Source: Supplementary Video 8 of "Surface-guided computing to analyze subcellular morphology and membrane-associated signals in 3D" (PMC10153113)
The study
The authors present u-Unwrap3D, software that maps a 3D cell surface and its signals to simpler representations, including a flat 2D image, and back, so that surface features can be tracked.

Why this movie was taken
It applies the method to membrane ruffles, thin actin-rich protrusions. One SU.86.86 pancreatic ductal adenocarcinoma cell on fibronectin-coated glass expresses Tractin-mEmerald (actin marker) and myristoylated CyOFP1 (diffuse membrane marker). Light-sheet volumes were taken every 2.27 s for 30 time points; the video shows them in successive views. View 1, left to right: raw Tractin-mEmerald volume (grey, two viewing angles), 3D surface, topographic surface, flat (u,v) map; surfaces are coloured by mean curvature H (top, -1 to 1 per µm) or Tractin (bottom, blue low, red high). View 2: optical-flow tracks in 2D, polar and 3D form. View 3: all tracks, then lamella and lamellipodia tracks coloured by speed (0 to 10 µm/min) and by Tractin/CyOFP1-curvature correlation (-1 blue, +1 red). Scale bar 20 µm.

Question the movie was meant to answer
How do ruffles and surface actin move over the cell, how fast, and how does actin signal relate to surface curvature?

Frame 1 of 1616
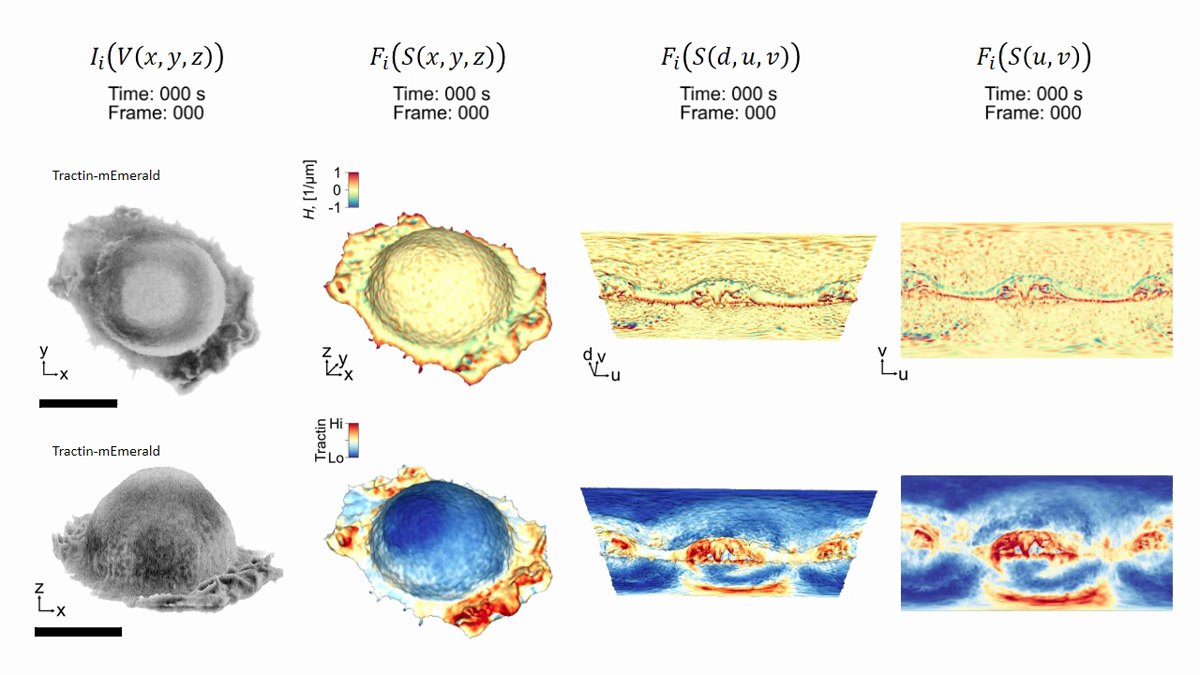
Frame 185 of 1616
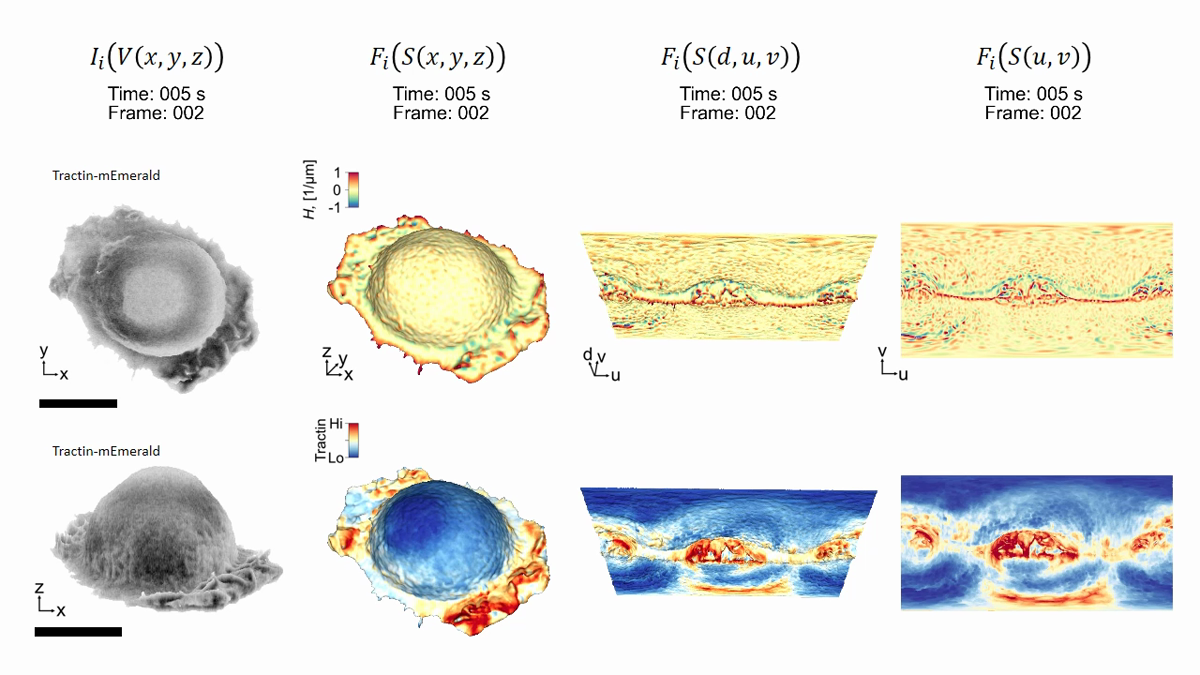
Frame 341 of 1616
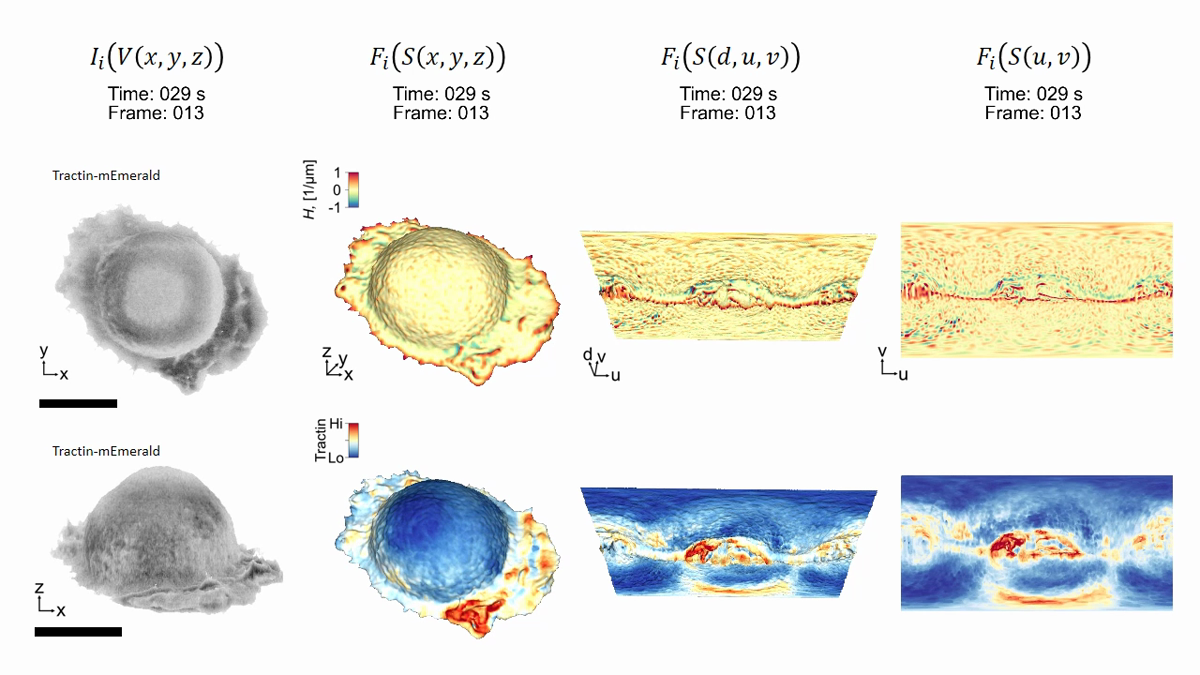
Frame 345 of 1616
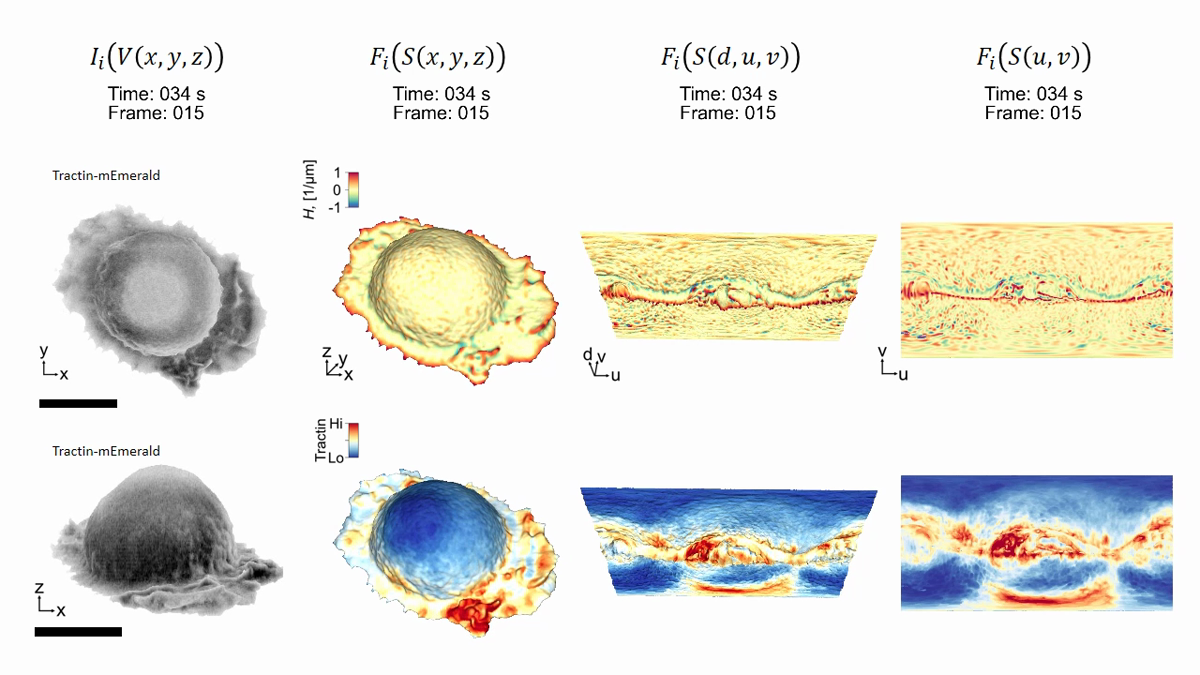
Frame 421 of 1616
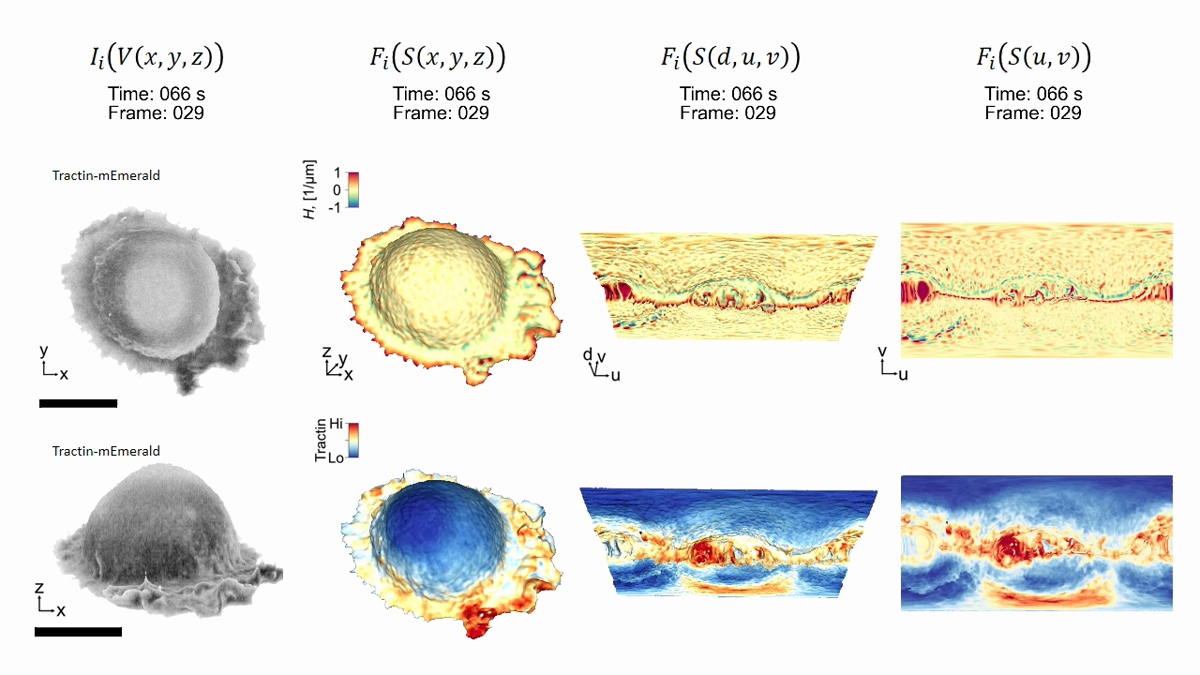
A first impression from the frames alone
A loop-shaped convex ridge sits on the Tractin hot spot, then shrinks and disappears: a possible macropinocytic cup closing. Frames: at 0 and 5 s the curvature surface at the tip shows what looks like a small oval ridge around a paler centre, in the same place as the strong Tractin patch. Tractin is weaker by 14 s and the hot spot is gone by about 20 s. By 29 s only a compact convex spot remains, and at 34 s the tip is a plain blunt point. Established: pancreatic ductal adenocarcinoma cells often take up fluid by macropinocytosis, in which an actin-rich circular ruffle closes and then loses its actin. Inference: the loop could be such a cup closing or failing. The loop is only a few mesh features wide, and a curled fold could look the same. No internalised vesicle is visible.

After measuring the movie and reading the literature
Two folds at a retracting tip, not a cup
What looked like one ring-shaped cup closing at the cell's tip is better read as two separate folds, one flattening while the other sharpens behind it, carried inward as the tip pulls back and a nearby actin patch fades.

The decisive test, cutting the raw membrane and actin volumes at the tip, cannot be run on a rendered video, and fluid uptake was not imaged. A hidden lumen is therefore untested. The event is also single: one tip, one cell, with the three passes replaying the same volumes and no other opened movie showing ruffling over time.

The first reader saw a loop-shaped ridge over an actin hot spot that shrank to a spot and vanished, and suggested a closing macropinocytic cup. The actin part is real: peak tip Tractin falls from 0.99 to 0.67 of the colour scale in 20 s, while the lower-left lamella and the dome stay flat. The fade is not unique, since another ruffling patch also dims. A frame-wide intensity rise between 32 and 34 s, also visible in the paper's kymographs, makes the final comparison unsafe.

The loop at 0-5 s is not supported. The printed copy of the same surface shows a filled convex bar, curvature is highest along it, and no enclosed centre is found up to 30 s. That test finds synthetic rings but missed a visible ring-like ridge pair elsewhere. A looser test could not separate the tip from other ruffles at 0-7 s. It did find full encirclement at 18 s, counting the cell margin, and the flat map shows concentric arcs then. This speaks for a late cup, although the actin is already low.

The sequence joins two objects. One ridge flattens (curvature 0.59 to 0.22 per um by 25 s). A second, near the margin at 2 s, sharpens into the later spot and persists to about 45 s. Automatic linking reproduces the second track in 6 of 9 settings and loses it by 18-20 s in 3.

I first read both as ruffles travelling inward. Their absolute speed, about 6 um/min, fits the paper's 2-10 um/min. But the margin retracts at about 0.3 of their 0.4 px/s, so to 32 s most of the motion is the tip pulling back. The actin patch also sits about 2 um inward of the bar and drifts only slightly. Independent ruffle travel, and actin driving these two folds, are not shown.

The paper already reports transient, successive, inward-moving ruffles and draws tracks at this region, some with negative actin-curvature correlation. It does not discuss macropinocytosis. Light-sheet work on macropinosomes resolves the sealing structures. Two folds on a retracting tip, about 78%; a cup, about 12%; low interest.

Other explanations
(1) Macropinocytic cup closing or failing, about 12%. For: actin-rich ruffling PDAC cell; local actin loss in about 20 s; small rounded hollows in the same patch in the raw side view at about 0-16 s; ring coverage 0.96-1.00 at 14-18 s and concentric arcs in the flat map. Against: filled bar at 0-5 s, no enclosed centre to 30 s, and the supposed shrunken remnant is another ridge. The side-view hollows are shaded projections and could not be assigned to this feature; the late ring includes the cell margin. No lumen or vesicle is seen, but neither could be tested. (2) Mesh or rendering artefact making the ridges, about 6%. For: small features, intensity step at 32-34 s. Against: they persist over separately meshed frames; bar about 1.2 x 3 um against 0.104 x 0.104 x 0.300 um voxels; mesh shift at most 0.4 px per step. (3) Bleaching or intensity drift alone, about 4%. For: other patches fade and the raw signal rebounds at 34 s. Against: lower-left lamella and dome are flat while the tip peak drops by a third in 20 s.

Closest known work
PMC10153113 (source, opened): same cell and region; transient ruffles moving inward, dissipating and succeeding each other at about 20 s. What is left over is only the description of one pair of folds at tip iv and its margin retraction. PMC8355319 (passages opened): lattice light-sheet of macrophages; most macropinosomes form by ruffle collision, and with PI3K inhibited spherical structures collapse back; differs because sealing structures are resolved there and not here. PMC8042924 (passages opened): Rac1-driven ruffles that collapse and buckle, some to cups; differs in optogenetic control. PMC5481797 and PMC7614961 (search openings only): circular dorsal ruffles as actin fronts, and Dictyostelium cup closure; both concern true rings or cups.

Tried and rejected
Hole-fill ring test: none at the tip 0-30 s; faint hits at threshold 0.15 only, 3 px at 32 s, 11 px at 34 s, 5 px at 57 s; it missed the ring-like front ruffle ridge pair at 0 s. Angular ring-coverage test: fires everywhere, so rejected as evidence either way at 0-7 s; tip maximum 1.00 at 18 s. Automatic ridge linking: ridge 2 lost in 3 of 9 settings; ridge 1 lost by 7 s in 1 of 9. My first claim that the ridges travel inward like the paper's ruffles was narrowed after measuring margin retraction. First flat-map crop missed the ridge; repeated on the ridge. A positional jump at 34 s suggested by dome thresholding was rejected by registration, at most 0.4 px; the intensity step stands. Side-view hollows could not be read as lumens.

